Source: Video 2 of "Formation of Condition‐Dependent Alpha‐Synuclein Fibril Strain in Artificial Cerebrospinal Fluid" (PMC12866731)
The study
The authors aggregate purified recombinant alpha-synuclein in a test tube, in artificial cerebrospinal fluid (aCSF, containing salts, calcium, magnesium, human serum albumin and other components) or in plain phosphate buffer (PB), and compare the fibrils. No cells are present in this movie.

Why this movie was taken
It is one of four high-speed atomic force microscopy recordings of fibrils formed in aCSF, adsorbed on APTES-treated mica, washed with aCSF and then imaged in liquid. By the text, Videos 1 and 2 are in PB, which lacks albumin and the other aCSF components, and Videos 3 and 4 are controls; nothing printed in the frames confirms the solution. It is a single panel, tapping mode, with no fluorescent marker. Colour is presumably surface height (brighter is higher); no colour scale is given. Horizontal streaks or blurred bands can be scanning artefacts. The printed clock runs from 0 s to 655 s over 132 frames, about 5 s apart. Scale bar 400 nm.

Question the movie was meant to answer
What, if anything, happens to the adsorbed fibrils over about 11 min in this solution?

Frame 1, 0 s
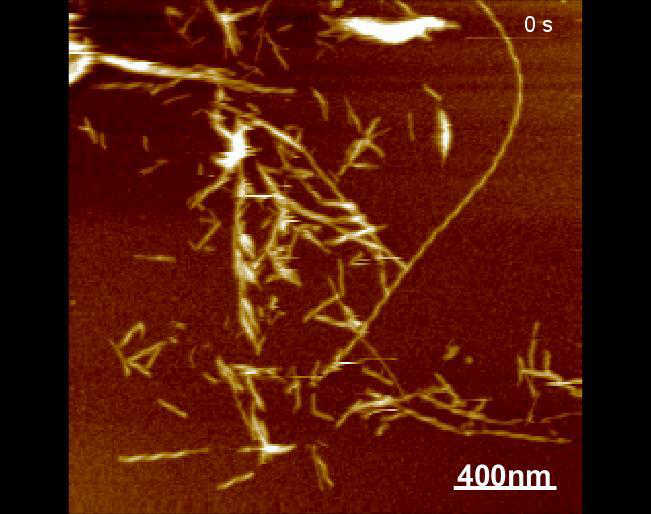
The alpha-synuclein here is already assembled into fibrils, which lie on the mica as a mixed population of short rods, longer filaments and bundles. Alpha-synuclein is disordered as a monomer. In a fibril, its central region stacks into a cross-beta core held by hydrogen bonds along the axis, while the acidic C-terminal tails stay outside as a flexible, negatively charged coat. That coat probably helps the fibrils bind the amine-bearing APTES surface, and its repulsion limits side-by-side packing unless ions screen or bridge it; in other work, calcium added to mature fibrils gathers them into clusters (PMC5789889).

These fibrils grew in aCSF and, by the text, now sit in PB without albumin, calcium or magnesium. The experiment asks whether they persist once that environment is gone, or instead shorten, break, unbundle, detach or rearrange. Growth seems less likely, since washing should have removed most free monomer.

At the start, many rods are only about 100–200 nm long, whereas one curving filament runs for about 1.6 µm within the field and leaves it at the top, so one of its ends cannot be watched. Shorter fibrils cluster along longer ones and cross in a network, and the tallest masses are probably stacked fibrils, perhaps with retained aCSF components. Thin scan-line streaks at some contacts may mark loosely held segments nudged by the tip. One frame cannot show whether anything is changing.

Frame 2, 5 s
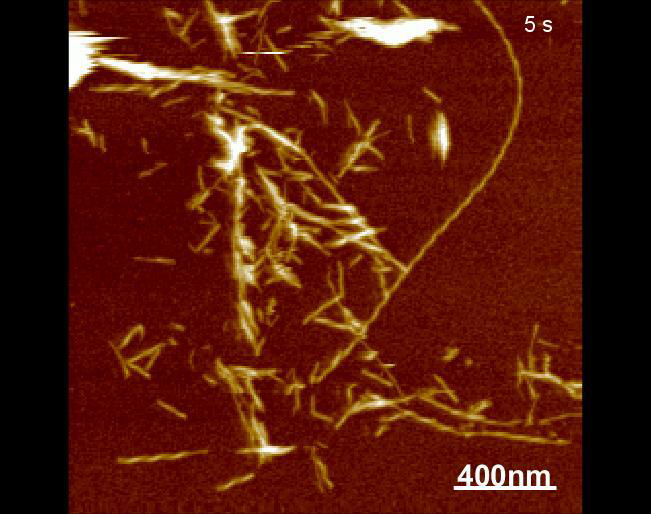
Most fibrils keep their length and place over these 5 s. The long filament follows the same curve and isolated short rods stay put, so leaving the albumin-containing medium causes no rapid, general disassembly of the cross-beta cores, and the surface still holds most fibrils firmly.

Local changes appear in the crowded network. Between the vertical bundle and the crossed rods, a tall rod that the tip streaked at 0 s is no longer in its place, and a tall piece now lies a few tens of nanometres to the side. Beneath the tall central mass, a side branch that looked continuous now has only a thin upper stretch joined to a thicker lower piece. Probably loosely attached fibrils shifted or left, though breakage is possible. Weak side-by-side contacts would be expected to yield before the hydrogen-bonded cores. Tip force could cause the same shifts, and one interval cannot show whether they last.

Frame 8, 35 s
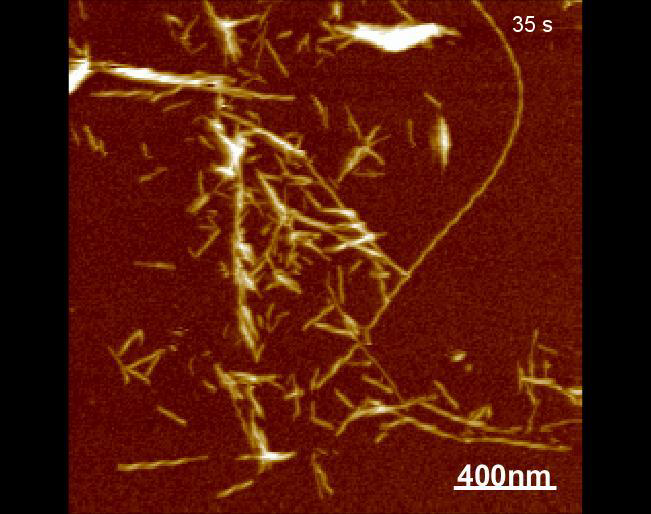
The fibril population is losing weakly held pieces from its crowded parts, while the cross-beta filaments themselves persist. The long filament keeps its curve and most isolated rods keep their length, so the rod ends in view show no measurable loss of subunits in 30 s.

Many of the changes are scattered and abrupt. A crossing piece leaves the small cluster near the left edge by 10 s, and separate rods remain. Below the long filament's lower crossing, overlying material clears at about the same time, leaving a thin, straight fibril in clear view. At 30 s a paired particle to its right is streaked by the tip, then appears as one compact body, suggesting it was pivoting or sliding.

The central mass, the upper left bundle and the isolated spindle-shaped bundle also look narrower by 35 s, the spindle gradually. This fits early unbundling, probably through weakened lateral contacts, possibly because bridging ions or albumin are gone. Tip forces could also sweep pieces away, and steadier tracking could sharpen the tall bundles, so solvent-driven release is not established.

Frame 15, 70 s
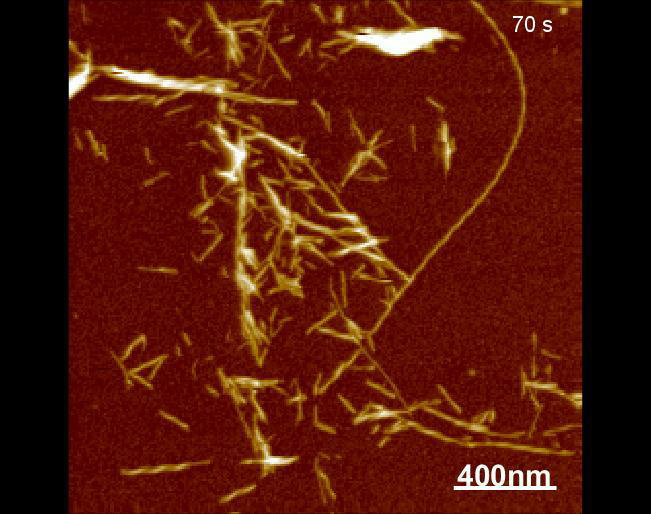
The fibrils are still shedding and loosening at weak contacts, while their cross-beta cores hold. The long filament and most isolated rods keep their length, and the central mass changes little after its earlier narrowing, so unbundling is patchy and not a steady thinning everywhere.

The compact body that seemed to pivot earlier is gone by 40 s, while the smaller particle beside it, present since the start, stays; brief streaks near the same site at 50–55 s suggest a piece was still loose there. At 40–45 s the lower paired strands lose the free arm at their inner end, as the tip disturbs it. The isolated spindle-shaped bundle narrows abruptly at 45 s under a tip streak and then shows a side projection, as if one rod had turned across another. At 55–60 s the base of the long vertical bundle loses height and splays into more distinct strands, and by 70 s the bundle above the upper left one, streaked from 55 s, has lost part of its top.

Whole pieces moving abruptly point to broken lateral or surface contacts; subunit loss would shorten fibril ends gradually. Electrostatic repulsion between C-terminal coats may help separate neighbours, but the streaks suggest tip force often supplies the final push.

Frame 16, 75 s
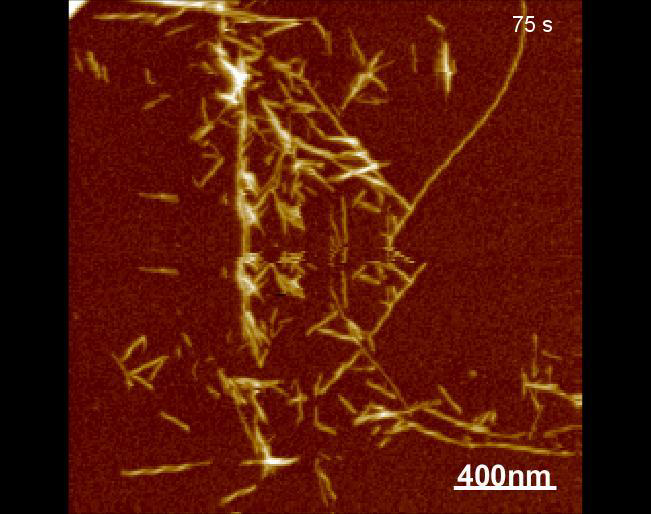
Most of the fibrils did not change over these 5 s. The imaged area slipped partway through the scan, so one stretch of the network is recorded twice and the long filament seems to be cut. This is neither breakage nor growth: its curve and side branches match on both sides of the seam, and the isolated rods and spindle-shaped bundle simply moved with the field.

Allowing for that slip, one piece of the network moved. The tall rod branching from the central mass toward the long filament is gone, leaving a thin diagonal fibril and a few short, low rods where it lay. A slanted strand now meets the tip of the upper left bundle on mica that was bare before. It is about as long as the lost rod, roughly 190 nm, and as high as a single fibril, so it is probably that rod, lifted off its neighbours and readsorbed, though the flight itself was not seen.

A whole rod moving without shortening, with an intact fibril left beneath, again suggests failed lateral contacts with the cross-beta core holding. A tip disturbance around the field shift could have dislodged it, so this is weak evidence for solvent-driven release.

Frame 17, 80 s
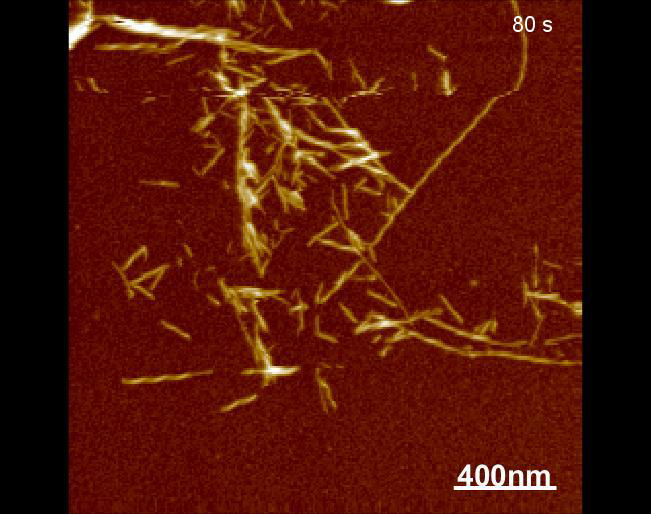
The fibrils did not visibly change over these 5 s. The imaged area jumped again, this time skipping a strip roughly 150–200 nm deep, so the kinked long filament, the shortened spindle-shaped bundle and the mostly missing tall mass at the head of the vertical bundle are not biological losses. That tall mass cannot be judged in this frame.

Below the jump, the network appears once more as a single copy, with the long filament joined to its side branches. This confirms that the earlier cut was a repeat scan. The lower branches, crossed rods, paired strands and even the thin diagonal fibril keep their lengths and contacts, so the cross-beta cores and most surviving attachments held through two disturbances of the scan. The tall thick bundle at the upper edge and the bare mica beyond the lowest rods have simply moved into view; neither shows growth or detachment. Release therefore remains intermittent, probably limited to the weakest contacts.

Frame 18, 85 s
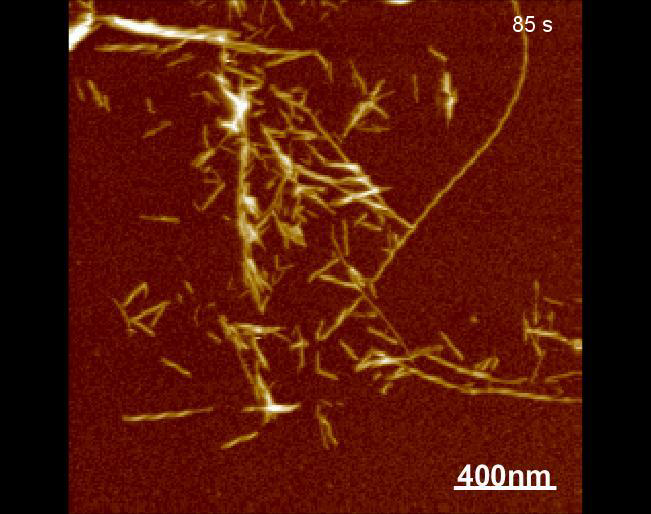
The fibrils are holding together, with no clear new break, release or growth over these 5 s. The imaged area is now recorded without a jump, which settles what the last frame left open. The long filament runs as one smooth, unbroken curve, the spindle-shaped bundle has its full length and side projection, and the tall mass still sits at the head of the vertical bundle. Lower down, the crossed rods, paired strands and splayed bundle base match their previous shapes once the shift of the field is allowed for.

Between the tall mass and the long filament, only the thin diagonal fibril and scattered short rods remain. The thick branch has not returned, so its loss was real, though whether solvent or tip removed it is still open. The cross-beta cores remain stable without the aCSF components. The weakest attachments probably failed first, leaving better-anchored fibrils that release more rarely.

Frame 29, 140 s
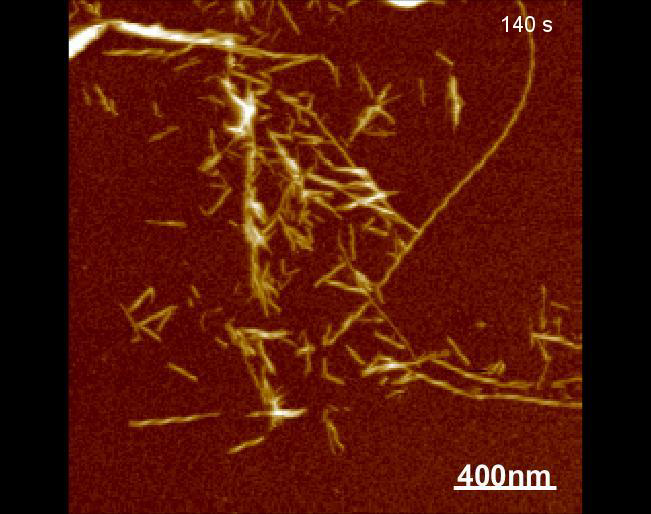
The fibrils keep loosening at a few crowded contacts, while their cross-beta cores persist. The long filament still runs unbroken to its side branches, and most isolated rods keep their length and position once the field's slow drift is allowed for, so there is still no sign of subunit loss from the ends.

The compact fan below the central network goes first: its tall upper piece is streaked by the tip at 90 s and gone by 95 s, exposing the lower rods, which then hardly change to 140 s. Near the base of the long vertical bundle, a tall overlying piece is disturbed at 105 s and gone by 110 s, leaving thinner, splayed strands. Around then, the lower bundle's crossing also frays into short projections, and by about 135 s the bend of the upper left bundle has lost height, after streaks there.

Each loss is a step, not a gradual opening, and tip streaks accompany three of them. That fits an overlying rod being pushed off weak lateral contacts. Repulsion between C-terminal coats without bridging ions or albumin may have weakened those contacts beforehand, but nothing here shows release without the tip.

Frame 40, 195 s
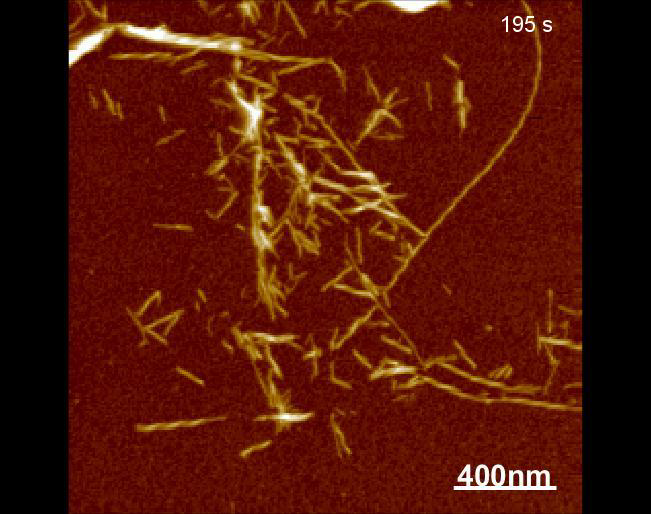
The fibrils are still giving up pieces at crowded contacts, while the long filament, its side branches and most isolated rods keep their length and place once drift is allowed for.

Two losses come together at 145–150 s. The central mass loses its lower side arm in one step, and the isolated short rod beyond the foot of the lower bundle shortens from about 150 to 130 nm as the tip streaks its outer end. A step of that size cannot be the slow shedding of single layers; either the rod broke across its core or a second, overlapping rod was pulled off.

The tall crossing beside the long filament holds until about 175 s, then loses its upper-right part by 185 s, leaving the rods lower and easier to tell apart, so an overlying piece probably let go or slid. The spindle-shaped bundle is streaked by the tip at 175–180 s and then looks slimmer, so mechanical help is likely there.

A short rod, roughly 50 nm long, lands on bare mica beyond the long filament, as a streak at 165 s and then steadily from 170 s. It is probably a released fragment that re-adsorbed, since new growth would need free monomer. It arrived before the crossing broke up but after the losses at 150 s, so its source is open.

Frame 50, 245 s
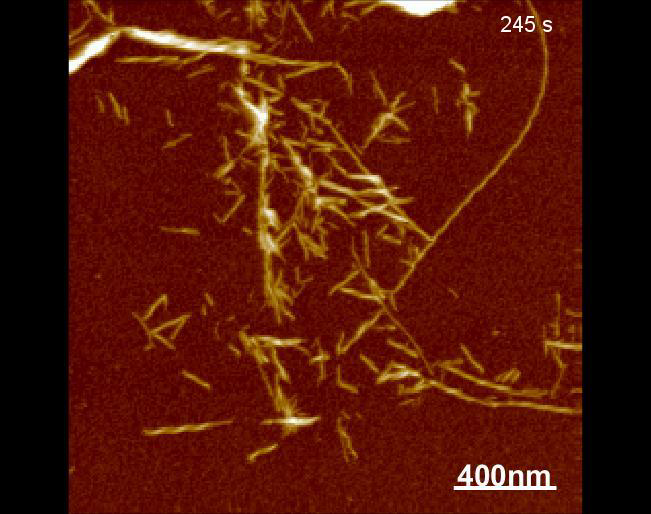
The fibrils have entered a quieter phase. The long filament, its side branches, the central mass and the crossing that lost material near 185 s keep their lengths and contacts once the slow drift is allowed for. The short rod that shortened near 150 s keeps its new length. Most cross-beta cores therefore show no resolvable end loss after about 4 min, and the contacts that survived earlier release are probably the better anchored ones.

The clearest change is in the isolated spindle-shaped bundle, which is still compact at 220 s. By 225 s its upper half has thinned and one rod projects sideways; at 240 s the tip streaks its middle, and by 245 s a second short piece lies on the other side. One or more short rods probably swung outward while still attached, since the pieces remain in place. This looks like lateral splaying more than fibril breakage, perhaps following the weakening seen near 175 s. Repulsion between C-terminal coats could open the bundle, but repeated tapping could do the same.

The short rod that landed beyond the long filament also remains, so its rebinding was not transient.

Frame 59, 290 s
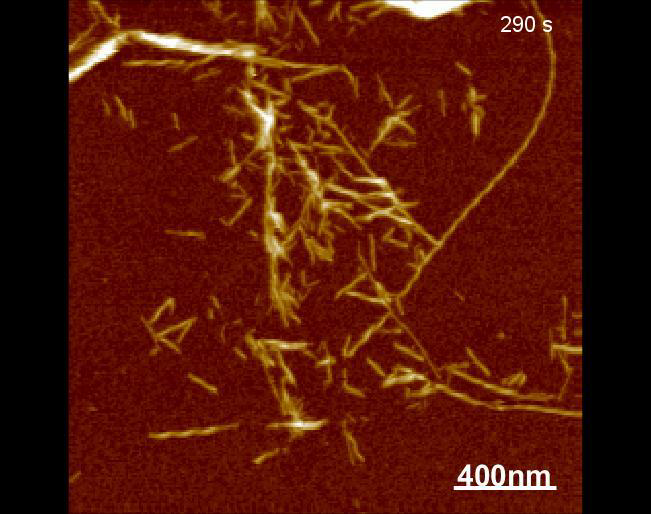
The fibrils stay quiet almost everywhere over these 45 s, but one isolated rod gets shorter. Once the small drift of the field is allowed for, the long filament, its side branches, the rods crossing beside it and the central mass keep their lengths and contacts. The spindle-shaped bundle keeps its splayed arms without opening further, and the short rebound rod remains in place.

The exception is the short rod beyond the foot of the lower bundle, which already lost its outer end. At about 255 s its inner end parts, leaving a low fragment beside it, and by 280 s the main body has gone from about 130 to 105 nm. The fragment staying next to it suggests that the rod snapped, or that a thin rod lying over or along it slid off; steady loss of subunits would leave no piece behind.

A tiny, tall spot appears below the upper left bundle by 280 s and is still there at 290 s. It could be a trapped fragment or a rod end lifted slightly, but it is too small to identify.

Nearly five minutes in this solution has not visibly eroded most cross-beta cores, though adsorption to the mica may itself help stabilise them.

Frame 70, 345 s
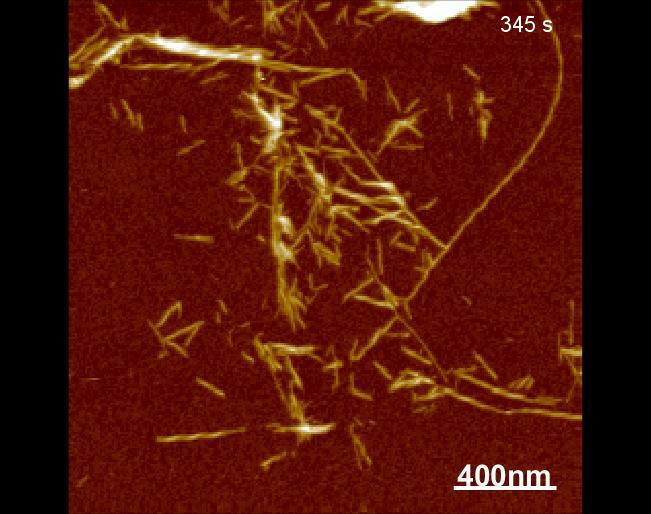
The quiet phase ends as several crowded contacts loosen again. The upper left bundle changes first: its outer arm begins to fork by about 300 s, the tip streaks it at 320–330 s, and by 335 s the outer part has become several thin, separated strands, with a thick piece remaining nearer the bend. Overlying rods probably slid or left, exposing those beneath.

Between 335 and 345 s, a short rod, roughly 80–90 nm long, appears on bare mica beside the crossing near the long filament, where a similar projection is lost. It was probably pulled free, turned and re-adsorbed nearby, supporting the earlier idea that shed pieces rebind. The vertical bundle also frays just below its tall mass at 335–345 s, with small tip streaks there, exposing fine strands.

The long filament and most isolated rods keep their length, so lateral contacts again fail while cross-beta cores hold. C-terminal repulsion may prime these sites, but the streaks implicate the tip in the upper left bundle and below the tall mass.

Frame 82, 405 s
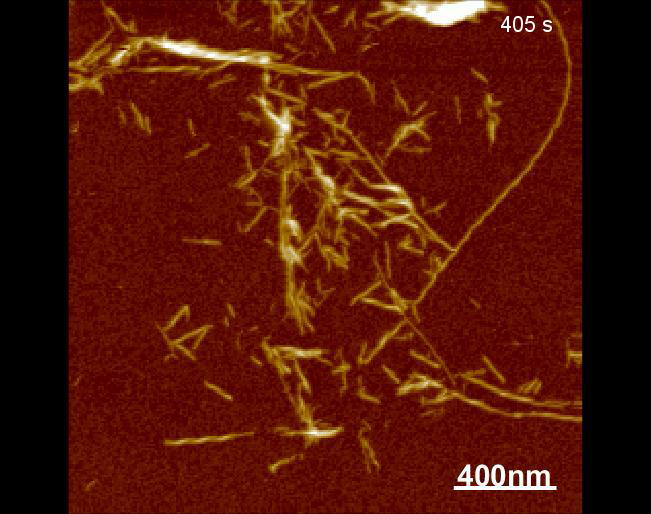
The fibrils settle again across most of the network, with renewed loosening concentrated in the upper left bundle. Its outer end spreads into several short projections by about 380–385 s. By 405 s the thick piece behind it looks shorter and lower, with tip streaks crossing it. Overlying rods have probably slid or left at the site that began opening near 300 s, so one loosened contact seems to expose the next. Repeated tapping could drive this as readily as the solvent.

The other clear step is beside the long filament. Between 345 and 355 s the lower strand of the crossing loses an overlying rod, and the paired short rods just below it fold into a more compact shape, as if the departing rod struck or joined them. The rod freed near 345 s stays beside the crossing, with a small piece near it. Near the uppermost tall mass the tip draws streaks at 395–400 s and a short piece at 405 s, probably a mobile fragment.

The long filament and isolated rods keep their length over this interval once drift is allowed for, so the cross-beta cores show no further end loss.

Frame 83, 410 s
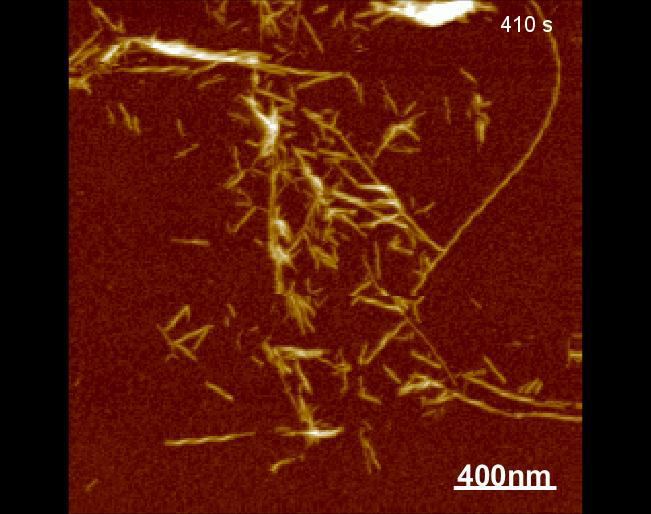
The fibrils did not visibly rearrange over these 5 s. The field slipped sideways by about 40 nm partway through the scan, so the offset in the vertical bundle near its splayed base, and the kink where the long filament meets its lower side branches, are not breakage. Above that seam the fibrils have moved together, while those below keep their places.

Once this is allowed for, the rods crossing beside the long filament, the central mass, the folded short pair and the splayed spindle-shaped bundle keep their lengths and contacts. The lower rods and branches are also unchanged. The surviving lateral contacts and cross-beta cores therefore held through another scan disturbance, consistent with release being intermittent and confined to weak sites.

The upper left bundle remains split into strands, but its outer end is partly cropped, so further loss there cannot be judged. The fragment near the uppermost tall mass is imaged as a small smear close to its last position, so it is still loose.

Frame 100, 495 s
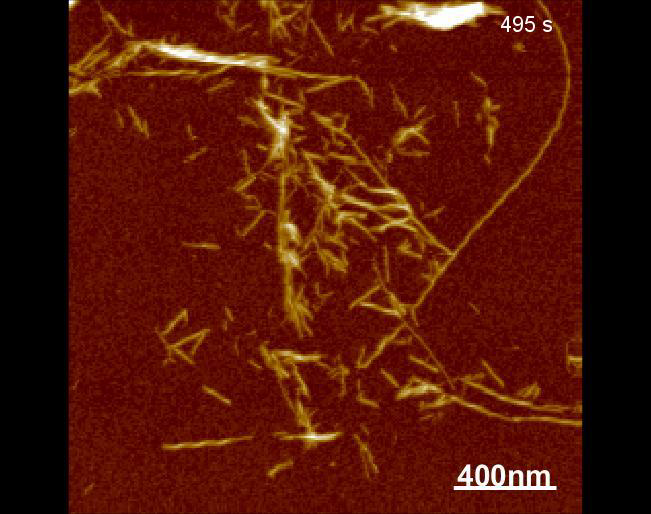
The fibrils remain mostly anchored, but a few exposed pieces are still giving way. The clearest loss is in the small branched cluster between the central network and the spindle-shaped bundle. Its long lower arm holds until 440 s, is disturbed at 445 s, thins at 450 s and is mostly gone by 460 s, leaving a stub and a small piece near its former outer end. An overlying rod may have slid off, but that remnant means breakage of a fibril cannot be excluded. Either way, change in a few steps argues against gradual subunit loss.

The upper left bundle's thick piece also loses height between about 470 and 495 s, continuing its earlier loosening. Two small pieces arrive as tip streaks at 480–485 s, one below the spindle-shaped bundle and one inside the long filament's bend, and both look compact by 495 s. The fragment near the uppermost tall mass has also stayed close by since 415 s, with a shift near 475 s. Shed pieces therefore keep landing.

The long filament, the rods crossing beside it and the vertical bundle run unbroken, so most cross-beta cores and contacts persist. Solvent and tip effects remain inseparable.

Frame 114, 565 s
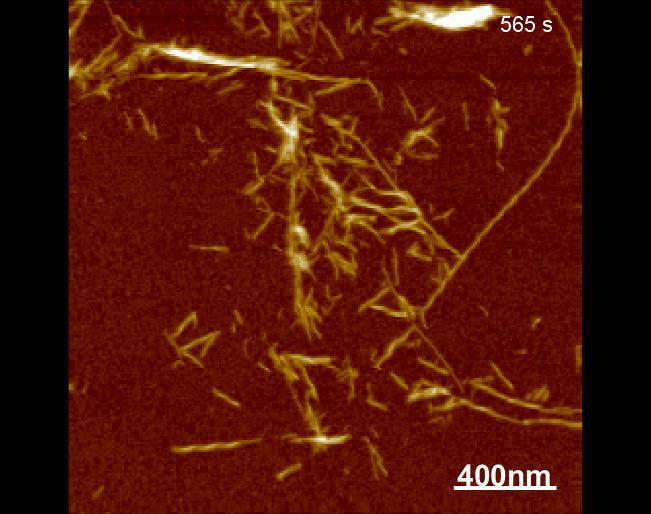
The fibrils mostly hold, while a few small pieces shift, leave or land. The clearest event is on bare mica between the long filament and the lower paired strands. The tip draws broken streaks there at 540–545 s, a compact piece roughly 50 nm long is imaged at 550 s, streaks return at 555–560 s, and it is compact again at 565 s, a little way from where it began. This is a mobile fragment held by few contacts and repeatedly moved by the tip, so adsorption is weak and growth is not indicated.

Two short structures yield, both with streaks. The branch below the long filament's lower end has its outermost piece disturbed at 515–520 s, and that piece is gone by 530 s; streaks nearby at 530–540 s suggest it was dragged away. The isolated rod left of the central mass is split or turned at 530 s into a looser group of short pieces. The tip is implicated in both.

The small pieces that landed near 485 s persist, the one below the spindle-shaped bundle still shifting slightly. The rods crossing beside the long filament, the central mass and the long filament itself are unchanged, so cores and stronger contacts remain intact.

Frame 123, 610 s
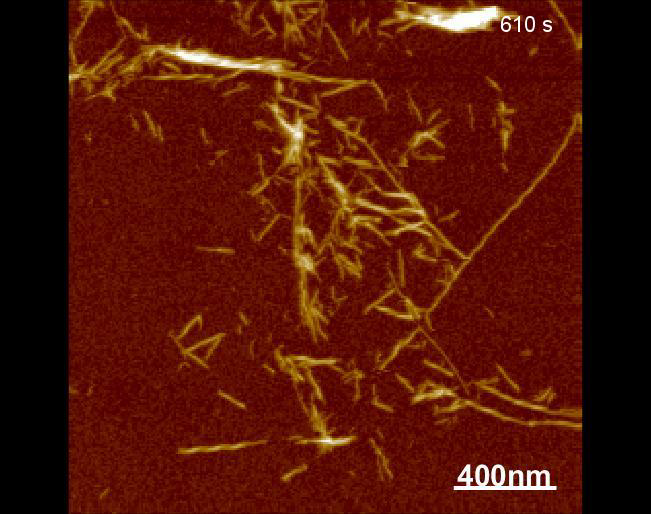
The fibrils still shed only small, weakly held pieces, and one of them shows what poor anchoring looks like. The mobile fragment beyond the long filament keeps moving: the tip streaks or displaces it between 570 and 595 s, and it ends more than 100 nm from its place at 565 s, close to the edge of the field. A faint streak remains at 600 s and nothing by 605 s. It may have detached or simply been pushed out of view. Either way, landing on the mica does not guarantee lasting adsorption.

The vertical bundle also loses height at its upper knob. A piece juts from the knob at 575 s, the tip streaks this spot at 580–585 s, and by 590 s it is lower while the strand beneath continues unbroken, so an overlying rod probably swung out and then left. The small cluster beside the lower paired strands opens slightly into thinner prongs by 610 s.

The rods crossing beside the long filament persist, and the filament's missing upper bend has drifted out of view, so the cores in view remain intact. Both clearest losses involve the tip.

